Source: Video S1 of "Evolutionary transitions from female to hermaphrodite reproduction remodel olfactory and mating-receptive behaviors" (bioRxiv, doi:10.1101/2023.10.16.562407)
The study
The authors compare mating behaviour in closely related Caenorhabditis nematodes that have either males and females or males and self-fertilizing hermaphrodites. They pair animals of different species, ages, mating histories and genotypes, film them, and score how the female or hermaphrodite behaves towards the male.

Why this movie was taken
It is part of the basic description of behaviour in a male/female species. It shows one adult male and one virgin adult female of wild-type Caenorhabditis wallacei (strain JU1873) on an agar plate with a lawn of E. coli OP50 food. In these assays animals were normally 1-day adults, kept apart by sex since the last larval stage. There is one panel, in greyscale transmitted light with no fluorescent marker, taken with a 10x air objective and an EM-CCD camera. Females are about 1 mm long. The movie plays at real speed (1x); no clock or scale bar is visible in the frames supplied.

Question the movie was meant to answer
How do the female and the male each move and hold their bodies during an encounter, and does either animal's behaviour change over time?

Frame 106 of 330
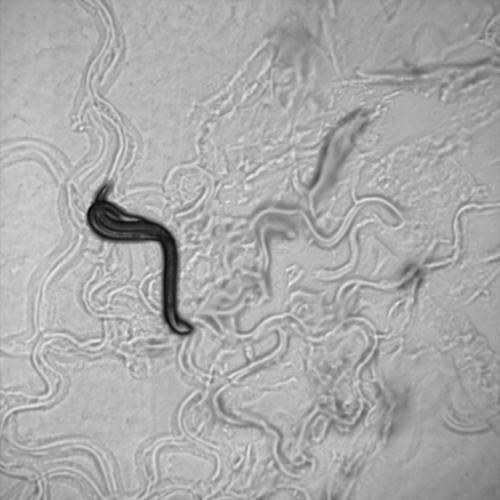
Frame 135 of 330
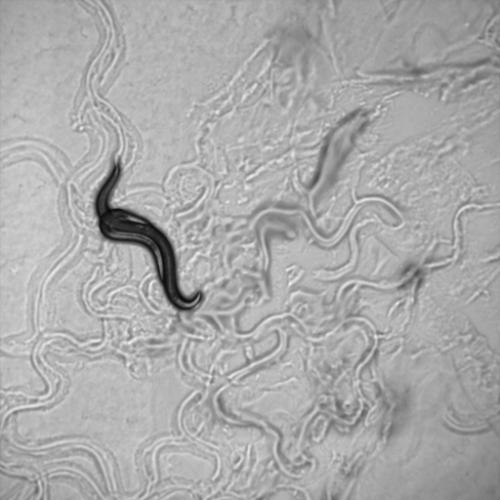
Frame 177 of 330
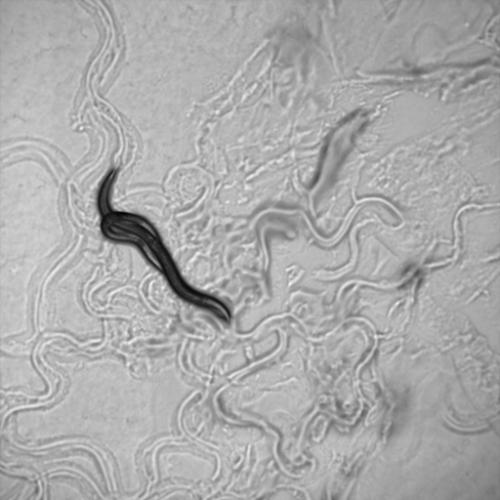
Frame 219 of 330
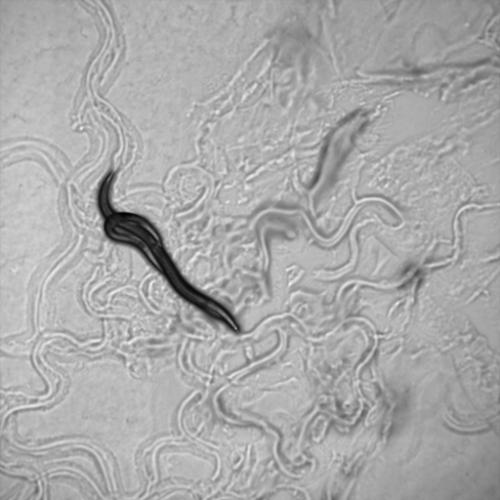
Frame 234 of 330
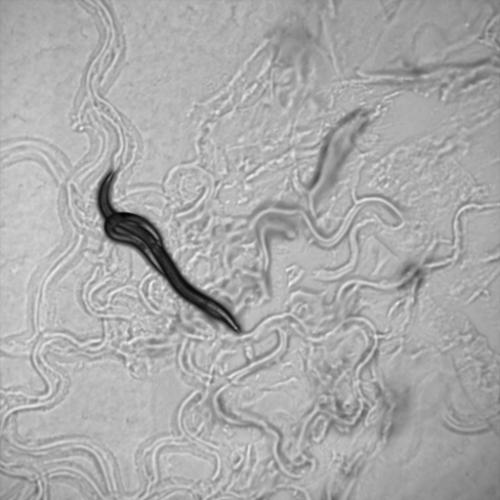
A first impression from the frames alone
Her stillness arrives in two steps: body travel fades first, head movement stops later. Seen: from about 135 to 177 her tail spike and main bends hardly advance, yet her head uncurls, hooks the other way (142-177) and straightens once more (189-198); then the head stops too. Inference: drive for body locomotion and for head movement may be withdrawn separately, perhaps by two cues (general male contact or scanning, then contact near the vulva) or by one graded signal with different thresholds. Mechanical hindrance by the wrapped male could also explain the early body slowing, since he holds her rear but leaves her head free; it would not easily explain the later head stop.

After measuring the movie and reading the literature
A courted female's head goes still last
When a male worm's tail reached her vulva, the female's body stopped before her head in both filmed encounters where this could be seen, but heads also kept moving during ordinary body pauses earlier in the same movies, so the lag may be nothing special to mating.

Tests that failed or could not be run come first. If the delayed head stop were a special feature of mating sedation, the head should not go on moving during ordinary trunk pauses. It does. In the C. nigoni movie S2, one of three trunk pauses before vulva contact (frames 298-307) has clear head movement; in the main movie the trunk is almost still at 114-118 while the head moves. Two other tests could not be run: a statistical order over many encounters, and males that scan but cannot find the vulva. No movie supplies them.

What is seen? In 2 of 2 sedated females whose head is in view, the head stops last. In the main movie, one C. wallacei female, the tail slows at about frames 129-133, although its tip is free of the male's coil. Her trunk keeps straightening, and tracked midbody points come within 3 px of their final place at about 157-175. Her head bends to one side, reverses, straightens, and stops at 195-197. Over 191-196 the anterior region changes strongly while midbody and tail are nearly or completely unchanged. So the first reader's order is right, but the midbody was not still by 135: the settling is graded, roughly from tail to head. With fixed boxes this order holds in only 3 of 9 threshold settings, because the male moves in the midbody box. S2 is cleaner: trunk quiet from 382, head until about 406, background zero. S6 does not show the head, and the S3 hermaphrodite never stops.

The two-cue proposal fails in both movies. The authors' dots in Figure 1B put the male tail on the vulva at 8 s, about frame 121, before the main arrest of trunk and head. In S2 vulva contact at 12 s also precedes both stops. A later cue, such as spicule insertion, remains possible.

The simplest reading, about 55%, is that head movement outlasts locomotion as in any pause, and sedation then quiets the head as well. A sedation-specific staged shutdown is about 20%. Cause and neural mechanism are untested, and the claim covers only these two females.

The paper says locomotion ceases 'at the moment' of vulval contact and scores locomotion only; Figure 1B shows the hooked then straight head without comment. Figure 5 and ufig1 do not show this experiment. The nearest paper opened, PMC7252393, shows that head and body quiescence are separable in C. elegans sleep. What is left as new is a small descriptive detail: the order in two mating females. The original C. remanei sedation paper was not read.

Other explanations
(1) Sedation-specific staged shutdown: one vulval cue, separate delays or thresholds for trunk and head. Compatible with 2 of 2, but head movement during pre-contact pauses removes the main reason to need it. ~20%.
(2) Two cues, scanning stops the body and vulva contact the head. Contradicted in 2 of 2: vulva contact comes before both stops. A later second cue (spicules, seminal signal) is not excluded; spicules are not resolved in S1. ~7%.
(3) Male brakes her rear while the head is free. For: he is coiled round the rear in both. Against: the tail tip projects free and slows early; he was coiled at 104-120 too, while tail and head moved; the S3 hermaphrodite keeps moving with a male attached. May contribute; ~10%.
(4) Passive unbending or lever amplification at the free end. Fits the trunk straightening, not the reversed head hook or S2 head bending with no trunk change. ~6%.
(5) Image artefact. Background change is 0; S1 box order is threshold-sensitive, S2 is clear. ~2%.

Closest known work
Nearest opened: PMC7252393. In C. elegans sleep, RIS-defective aptf-1 mutants stop body bends but keep moving the head, so head and body quiescence are separable. Same: head moving on a still body. Differs: mutants in sleep, no order of stopping. Left as new: the observed order in 2 wild-type mating females.
Source preprint 10.1101/2023.10.16.562407 (opened): same movies; arrest and relaxation at vulva contact, no head lag.
PMC6736843 (passages read): RIS activation cuts velocity ~80% within 4-5 s and inhibits head movement, with posture held rather than straightened.
PMC12843523 (passages read): C. remanei and C. brenneri females slow in contact with males; 1 frame/s, whole-animal speed.
PMC4455605 (opened): no passage on sedation or immobility.
PMC4099128 (abstract only): hockey-stick posture in lethargus.
PMC3704448 is not in the open collection; the original C. remanei sedation paper (reference 10) was not read. Either may describe head movement.

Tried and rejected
My first reading, a sedation-specific staged shutdown, was demoted after the missing control was run: the head also moves during trunk pauses before vulva contact. Head-anchored midbody tracking puts midbody and head stopping together at ~193-195; set aside because those points slide with the head tip, but reported. Rear and midbody boxes after 207 not read as female movement because the male is there. S2 head-box change after 409 not counted (pumping possible). S6 unusable: head out of frame.

